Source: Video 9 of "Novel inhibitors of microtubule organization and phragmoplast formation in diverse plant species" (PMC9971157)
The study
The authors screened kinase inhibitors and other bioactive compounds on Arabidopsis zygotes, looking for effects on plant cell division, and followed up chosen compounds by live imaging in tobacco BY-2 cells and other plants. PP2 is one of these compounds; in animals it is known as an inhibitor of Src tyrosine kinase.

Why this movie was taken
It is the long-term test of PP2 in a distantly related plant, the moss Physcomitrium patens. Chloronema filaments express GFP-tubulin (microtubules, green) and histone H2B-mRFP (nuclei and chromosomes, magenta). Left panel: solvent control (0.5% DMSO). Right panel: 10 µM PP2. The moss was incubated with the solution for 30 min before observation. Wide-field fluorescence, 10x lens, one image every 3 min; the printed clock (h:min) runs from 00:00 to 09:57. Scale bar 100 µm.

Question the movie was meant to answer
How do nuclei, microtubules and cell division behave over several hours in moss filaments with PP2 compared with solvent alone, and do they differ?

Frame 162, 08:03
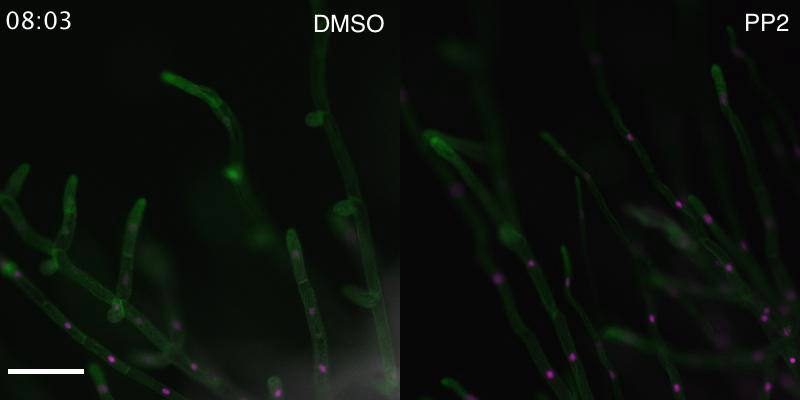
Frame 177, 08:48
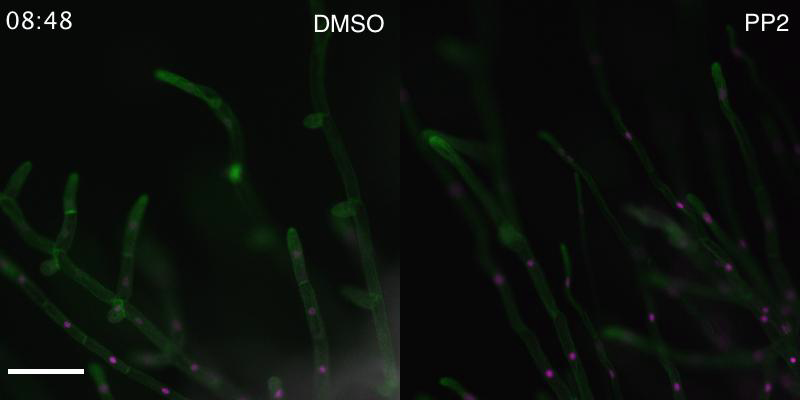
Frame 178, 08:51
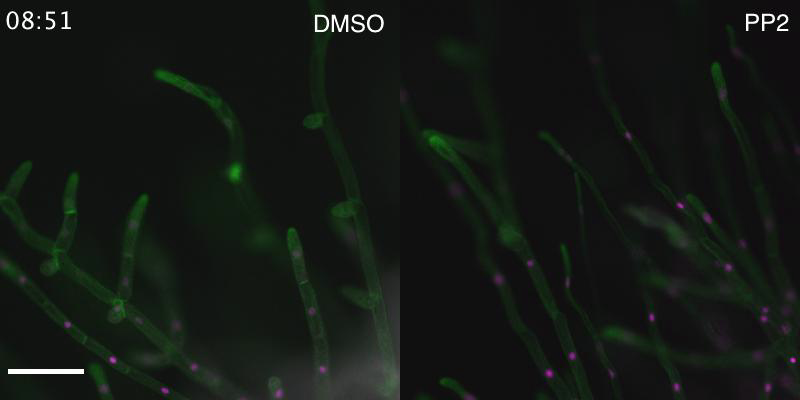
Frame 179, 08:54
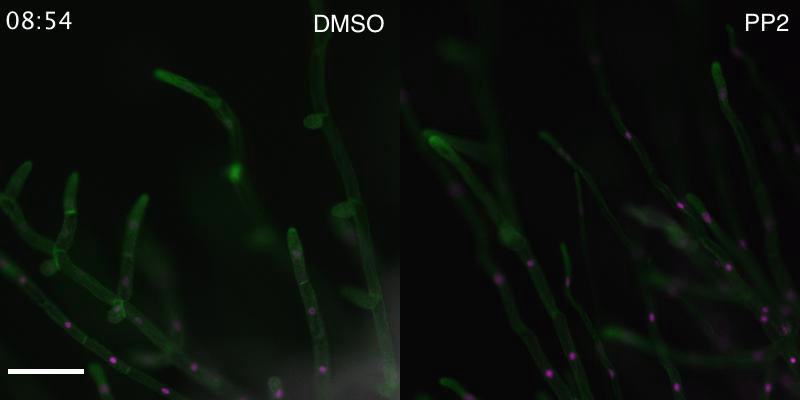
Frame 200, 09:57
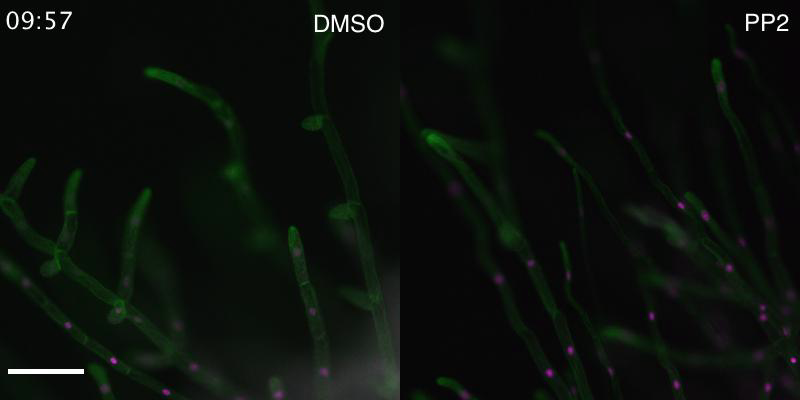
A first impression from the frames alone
The reunited daughter nuclei behave as one H2B mass that follows the tip. Seen: the two H2B masses meet by about 08:00, become one mass about twice as bright as either daughter before, do not separate again, and move forward together as the tip advances about 4 µm. Inference: the nuclei may have fused, or may be tightly apposed and share one positioning system. Fusion would turn failed cytokinesis into a route to a single polyploid nucleus; apposition would leave a binucleate cell. The 10x wide-field images cannot tell these apart.

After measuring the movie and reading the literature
Sister nuclei reunite after blocked moss cell division
In a moss cell whose dividing wall was blocked by a drug, the two new nuclei came back together into one spot that stayed together and moved towards the growing tip, but the movie is too coarse to show whether they truly fused.

Whether the nuclei fused cannot be tested in this movie: there is no envelope marker, DNA measurement or later mitosis. What can be tested is the reunion, and it is real.

In normal moss division a wall forms and the daughters stay apart. The one DMSO cell I followed does this. In the named PP2 cell the daughters sit about 43 µm apart for hours with no lasting wall seen. The rear one then moves forward; two peaks are resolved to 07:48 and one at every later sampled frame to the end. Integrated H2B is about 1.8-1.9 times one daughter, though the peak is only about 1.5 times brighter. The mass advances about 10 µm while the tip advances about 5 µm, so it catches up late and does not hold a fixed distance.

The count is small: 1 of 1 filmed moss PP2 mitosis that could be followed. A second pair in the panel meets at about 06:06-06:24, adds in signal and stays together, but its division was not filmed. Another close pair stayed two throughout, cell membership unknown. Other filmed PP2 mitoses could not be followed.

The authors' zygote movie gives the most useful warning. There the PP2 nuclei look like one round mass, then re-resolve into two from frame 34 and stand clearly apart at frames 53-57. Only then do they condense and share one metaphase plate at frame 59, a plate also shown in Figure 1G. One mass therefore need not be one nucleus. This is one cell of another species. In moss, a 2019 study states that nuclei of multinucleate cells stay so close that boundaries often overlap. Against this, neither moss pair separated again in 2 to 3.5 hours. I infer close contact at about 70% and fusion at about 25%. That nuclear positioning drives the approach is also inference.

The finding is in the source paper. The text reports binuclear cells and 'subsequent nuclear fusion', citing this movie. Figure S9C shows this same cell, yet its legend says 'two accompanied nuclei'. Text and legend disagree on exactly the point the first reader left open. BY-2 cells in Video 3 end with touching nuclei, 3 of 3, but these never moved far apart; Video 6 is too short.

What is left as new is modest: the timing, the added signal, a second example, and a reason to read 'fusion' with care. An envelope marker, or the next mitosis in moss, would decide it.

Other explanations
1. True fusion into one polyploid nucleus, as the text asserts ('subsequent nuclear fusion'). For: rounding, no re-separation in 2 of 2 pairs. Against: V1 counterexample, moss precedent, the legend's 'two accompanied nuclei'. Additive signal fits either. About 25%.
2. Overlap of nuclei in different cells or filaments: about 3% for the named cell (both nuclei from one filmed mitosis); less certain for the second pair, whose division was not filmed and whose rear nucleus began out of focus.
3. Focus, compression or display artefact: about 2%. Neighbouring nuclei are steady, a nearby 8-11 px pair stays resolved. Chroma compression blocks do limit shape evidence.
4. A special tip-following behaviour of the merged mass: not shown. The gap to the tip widened then shrank; ordinary apical nuclear positioning would do this.

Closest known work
PMC9971157 (source, opened): same cell and event; text says fusion, legend says accompanied nuclei; no quantification found.
PMC6433463 (Kozgunova et al. 2019, eLife, opened), nearest other paper: moss kinetochore RNAi. Same: failed cytokinesis leaves multinucleate cells with closely associated nuclei and overlapping boundaries; some re-enter the cell cycle and yield polyploid plants. Differs: genetic cause; DNA content and later mitosis were examined. Left as new here: only timing, signal addition and a second example.
PMC12708537 (opened at passages): moss cyr1cyr2, failed cytokinesis, multinucleate cells; no nuclear fusion passage found with my search words.
PMC4712874 (abstract only): Arabidopsis embryo cytokinesis mutants with multiple, often polyploid nuclei.

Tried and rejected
Added brightness and Gaussian width: rejected as tests of fusion; both readings predict them. Some single-daughter fits failed (frames 61, 145) and were discarded. Other filmed PP2 mitoses: too dim or out of focus. V8 lacks histone; V6 too short. My first draft said the V1 nuclei were separate at frames 55-65: frames 60-65 are daughters of a second mitosis (plate at 59), so only frames 34-57 count as re-separation. First draft also counted V3 as full reunion; narrowed. A close PP2 pair that never merged is now reported. 'Twice as bright' holds for the integral, not the peak; 'about 4 µm' is low.

